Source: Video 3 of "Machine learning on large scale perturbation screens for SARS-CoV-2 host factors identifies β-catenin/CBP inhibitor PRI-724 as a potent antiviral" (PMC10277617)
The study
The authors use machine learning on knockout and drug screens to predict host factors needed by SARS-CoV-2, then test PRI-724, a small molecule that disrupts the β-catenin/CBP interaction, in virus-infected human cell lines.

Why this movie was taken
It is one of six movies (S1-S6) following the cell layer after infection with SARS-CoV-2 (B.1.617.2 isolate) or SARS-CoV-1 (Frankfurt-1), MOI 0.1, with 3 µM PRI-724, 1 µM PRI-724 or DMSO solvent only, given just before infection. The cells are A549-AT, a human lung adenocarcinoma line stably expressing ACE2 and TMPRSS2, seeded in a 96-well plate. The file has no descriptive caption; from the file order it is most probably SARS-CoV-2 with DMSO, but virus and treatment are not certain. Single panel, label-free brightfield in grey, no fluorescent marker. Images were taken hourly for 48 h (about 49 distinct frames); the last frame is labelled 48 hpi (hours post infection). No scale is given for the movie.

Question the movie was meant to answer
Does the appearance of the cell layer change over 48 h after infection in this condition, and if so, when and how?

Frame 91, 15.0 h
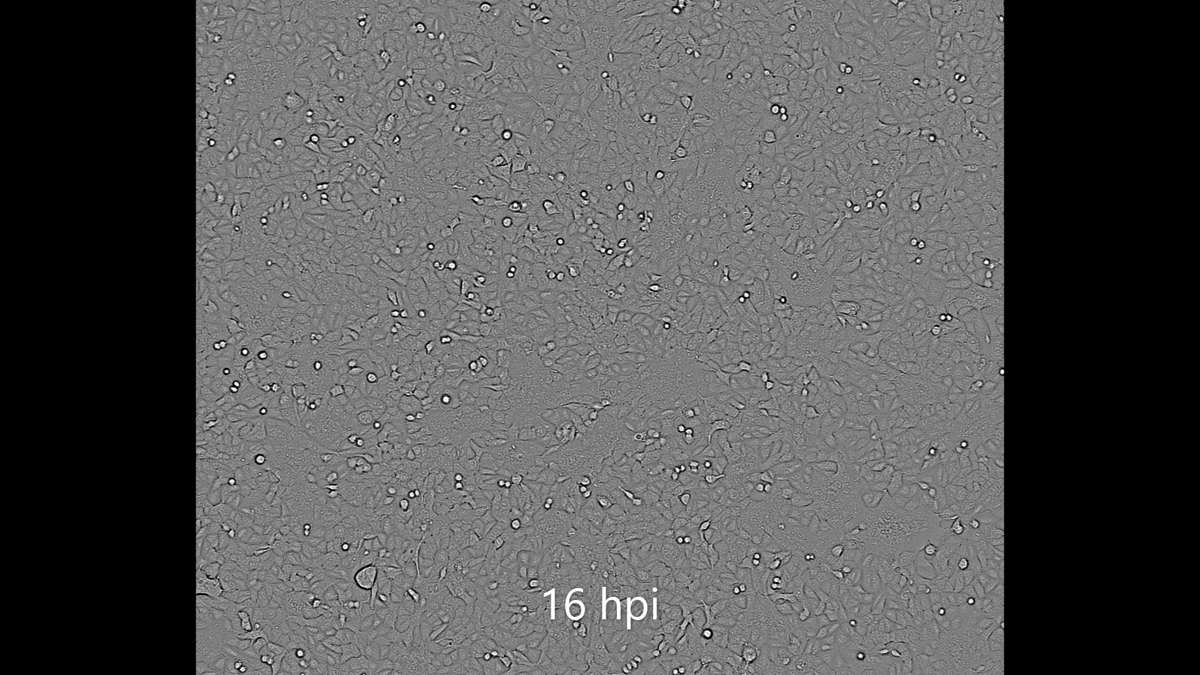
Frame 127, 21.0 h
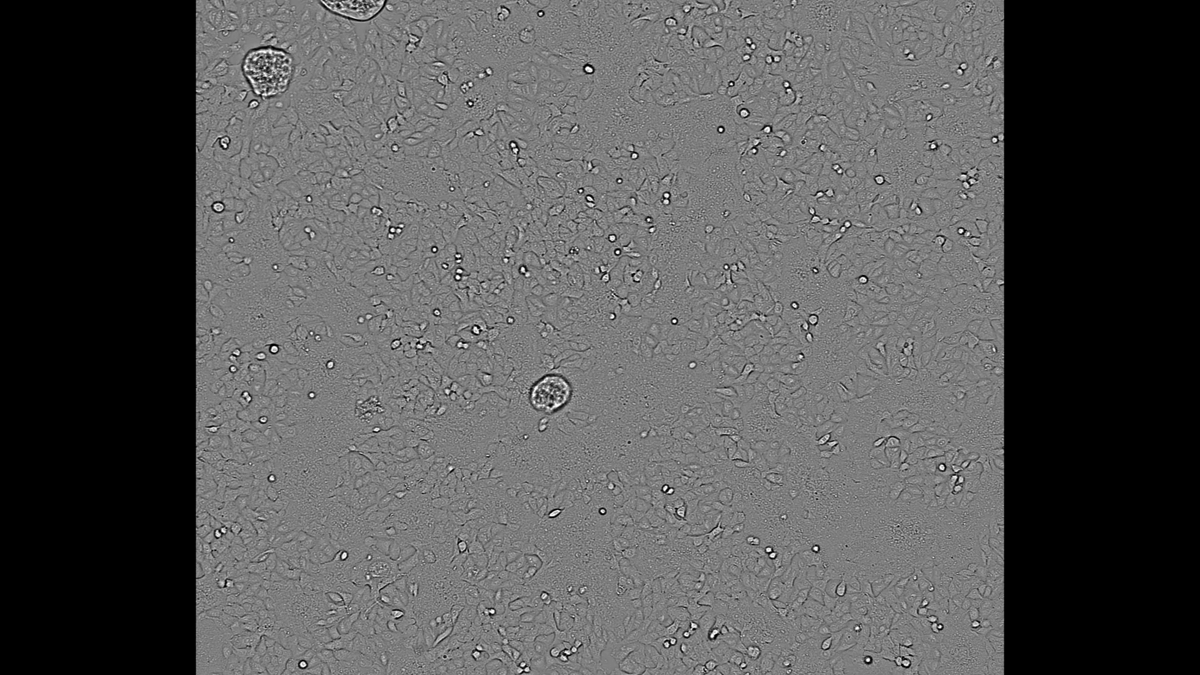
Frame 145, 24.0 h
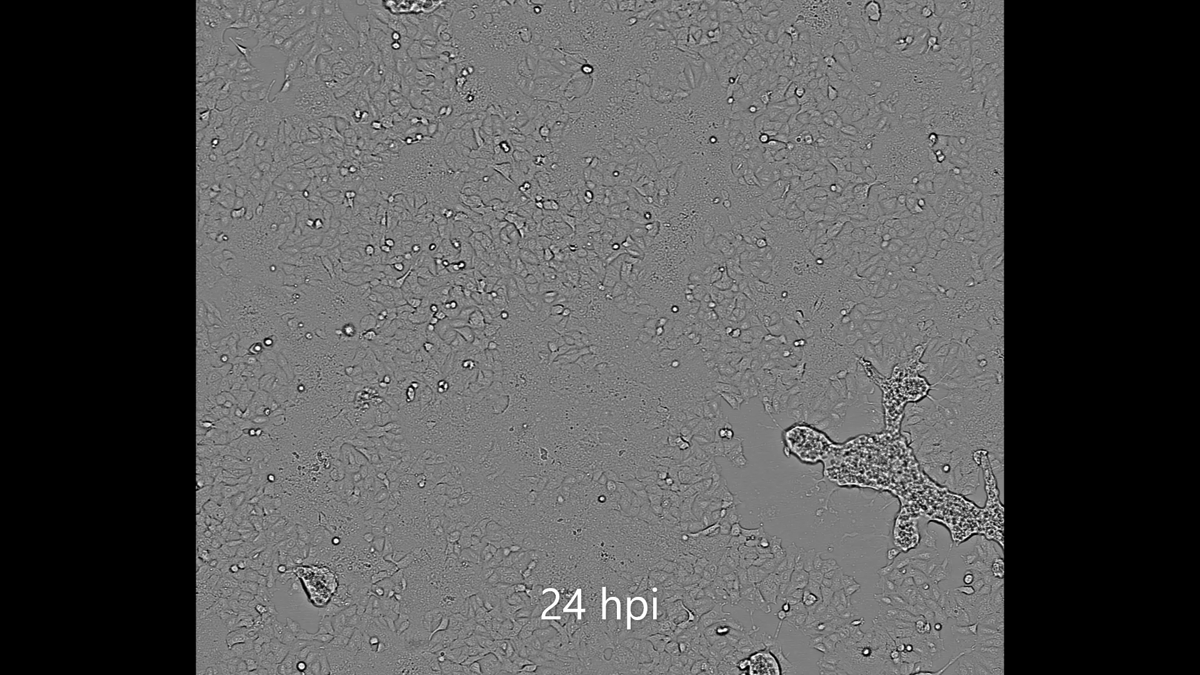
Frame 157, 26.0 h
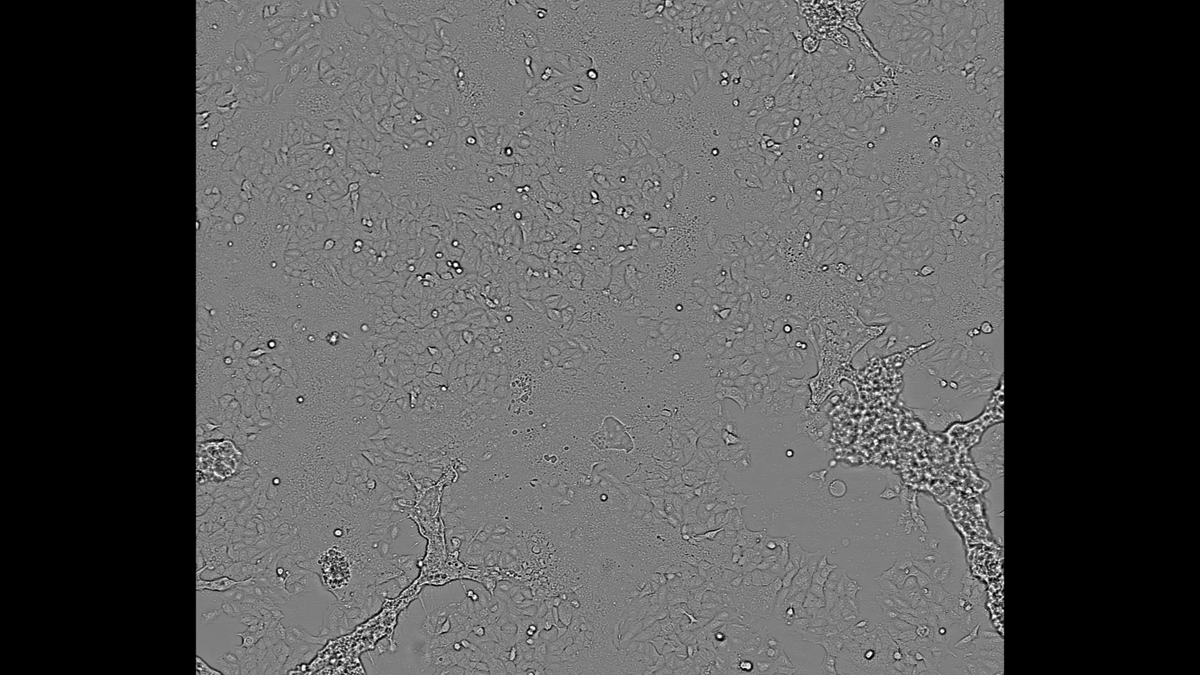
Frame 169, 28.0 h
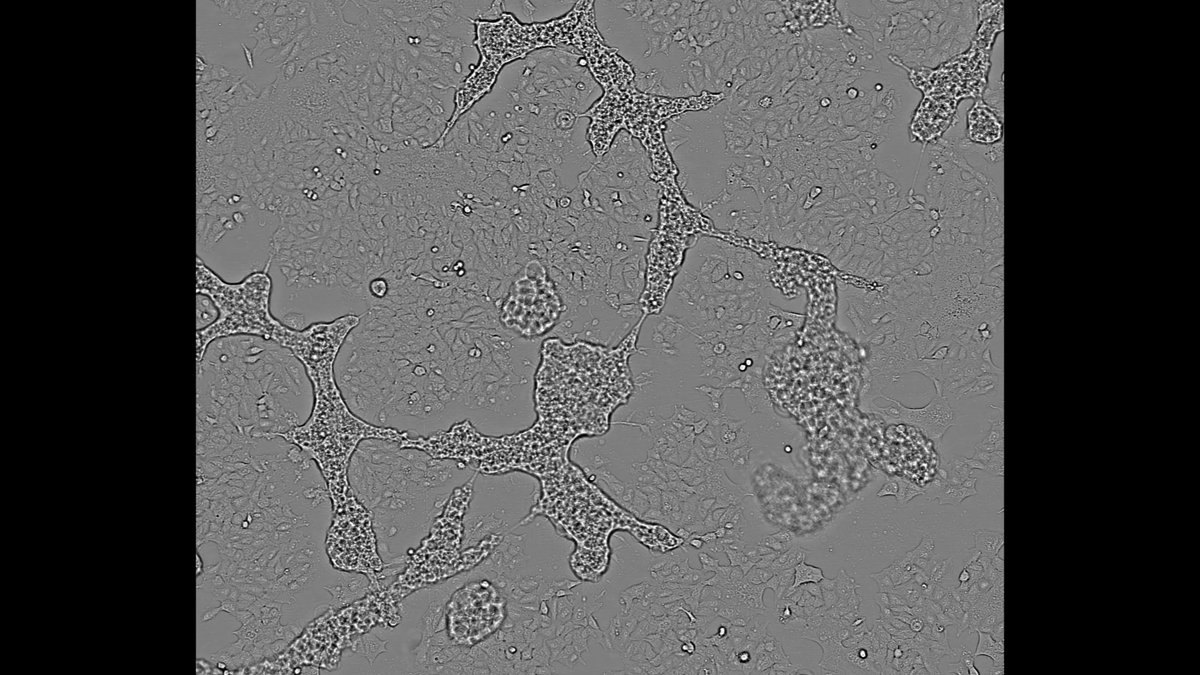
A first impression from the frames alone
A similar delay of about half a day separates fusion from collapse in both waves. Seen: borders fade from about 11-13 h and large territories collapse at 24-28 h; islands on the opposite side lose their borders from about 35-39 h and the same ground collapses at 46-47 h. Both intervals are roughly 10-15 h although the second wave starts about a day later, when neighbours are mostly gone. Inference: collapse may be set by a clock that starts with infection or fusion (viral protein load, host shut-off, a death programme), rather than by elapsed culture time, medium exhaustion or area alone. The first small syncytium, which contracts at 19 h, shows the delay is not rigid.

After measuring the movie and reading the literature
Late fused sheets recoil together despite different ages
In virus-infected lung cells, areas fused early and areas fused half a day later both lay flat for very roughly half a day before peeling off, but the late area and one large sheet in another movie then let go within a few hours largely regardless of when each part had fused, so a fixed timer in each patch is not shown.

When SARS-CoV-2 spreads through a lung cell layer, infected cells fuse into flat sheets that later recoil into strands and rafts. The first reader saw this twice in one field with similar delays and proposed a clock in each patch. I mapped, hour by hour, where borders were lost and where ground went bare. The same scoring finds almost no fusion in the two protected movies (8 and 0 of 864 tiles).

The two waves are real. Fused ground peaks at 27% at 25-26 h and empties over 24-39 h; surviving islands fuse mainly at 30-38 h and empty at 46-48 h. Median delays are 10 h and 13 h, but individual areas range from about 3 h to over 20 h, and the end of filming caps the second set. The agreement is loose.

What cannot be shown comes first: one field per condition, hourly, without markers, cannot tell a mechanical unit from another shared trigger. The testable question is whether, in the same hour, longer-fused ground is likelier to fail. In the first wave it is: odds 1.66 per five hours (1.44-2.01). That supports part of the reader's idea. In the second wave the effect is small (1.16, 1.05-1.34): 157 of 246 flat tiles went bare in three hours, at 55-71% in every age group. In the SARS-CoV-1 movie 502 of 535 flat tiles went bare in six hours, at least 90% in each age group, though the hourly age effect there is too imprecise to exclude one like the first wave's (0.81-2.69). In the low-dose SARS-CoV-2 movie age showed no effect (0.94, 0.71-1.26).

So joint recoil, little sorted by age, occurs in 2 of 4 episodes. I first read this as each connected sheet failing as a whole. That is too strong. In the first wave connected areas emptied piecemeal over many hours, and in the second wave separate areas emptied together. Only the SARS-CoV-1 film, with 519 of 547 tiles of one sheet lost and a visibly pulled edge, looks like a single unit.

The supported conclusion is modest: fused age raises the chance of collapse in one episode, a fixed patch timer is not shown, and a shared event probably sets the moment in two. The cause of that event is untested.

The paper's Figure 2 reports fusion from 16 hpi, confluence loss after 24 hpi and an averaged curve compatible with two falls, without delays or a second wave in the passages read; Figure 1 has no time course. Spike syncytia rupturing at about 12 h are known, so the half-day interval itself is ordinary.

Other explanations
1. Patch timer from fusion or infection, with wide scatter. For: wave 1 age effect; overlapping medians in both waves and in Video 6. Against: the similar collapse rates across ages in wave 2 and Video 6, no age effect in Video 2, delays from about 3 to over 20 h. About 25%; it may act together with a shared trigger. Fusion time is also only a proxy for infection time, so a timer from infection is not excluded.

2. One common clock for the whole well (medium exhaustion, elapsed time). For: near-simultaneous baring at 46-48 h, including separate components, and at 37-41 h in Video 6. Against: in Video 3, 88 of 109 tiles fused at 8-20 h were bare before 40 h against 15 of 220 fused at 32-40 h (the late group had less time, so the contrast is partly built in). As sole cause about 5%; as trigger of wave 2 it is not excluded.

3. Connected sheet as the mechanical unit. For: Video 6, one 547-tile component, 519 bared at 37-44 h, images of a pulled sheet. Against: piecemeal baring of wave 1 components and joint baring of separate ones in wave 2. A special form of the best explanation, about 25% within its 50%.

4. Critical size. Largest fused component before collapse 59, 171-189 and 608 tiles, and at most 14 in Video 2, so no fixed threshold. Delay against area at event level 0.10, with poor area data. About 5%.

5. Truncation at 48 h and the requirement that collapse follows fusion. These certainly push the two delays together; as the whole explanation of the agreement about 10%.

6. Rafts scraping or pulling the sheet. They cross the field at 39-46 h. Not excluded; about 5% as sole cause.

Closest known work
PMC8384103 (opened at passages) is the nearest: spike/ACE2 HeLa co-culture, syncytia grow and tend to rupture at 12 h after co-culture through caspase-9 and GSDME. Same: about half a day from mixing to the end. Differs: no virus, LDH release and rupture, not sheet recoil. Left as new: per-tile comparison of early- and late-fused ground in one infected well, and the two joint recoils across fusion ages.

PMC10277617 (source, opened in part): same movies, whole-well onset of fusion and confluence loss only.

PMC11166935 (opened at passages): label-free SARS-CoV-2 U2OS imaging from infection to syncytia (visible from 10 h) and death; no fusion-to-collapse interval in the passages read.

PMC10990222 (search opening only, not opened): infection kinetics and syncytia of variants in Calu-3.

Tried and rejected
My first claim, that connected sheets recoil as one whatever their fusion age, was narrowed: components bared piecemeal in wave 1, separate ones bared together in wave 2, and age does matter in wave 1 and slightly in wave 2. The wave 2 rho of 0.04 was replaced, as it selected on the outcome.

Rejected: splicing or field change at 33-34 h; flat ground at 34-46 h being bare glass; threshold dependence (border cut-offs 2.2-3.0, tiles 16-40 px). Constrained permutation leaves an excess age correlation in wave 1 (0.57 v maximum 0.47), a small one in Video 6 (0.15 v 0.13), none clear in Video 2 (0.70 v 0.71). The permutations treat tiles as independent. A straight sweep of collapse was weak (plane R2 0.03-0.16), so direction rests on images only. Some tiles called fused early but bare at 47 h may have been refilled by cells; not resolved.

Not possible here: replicate wells (one field per condition), imaging faster than hourly, death or adhesion markers, synchronised fusion.

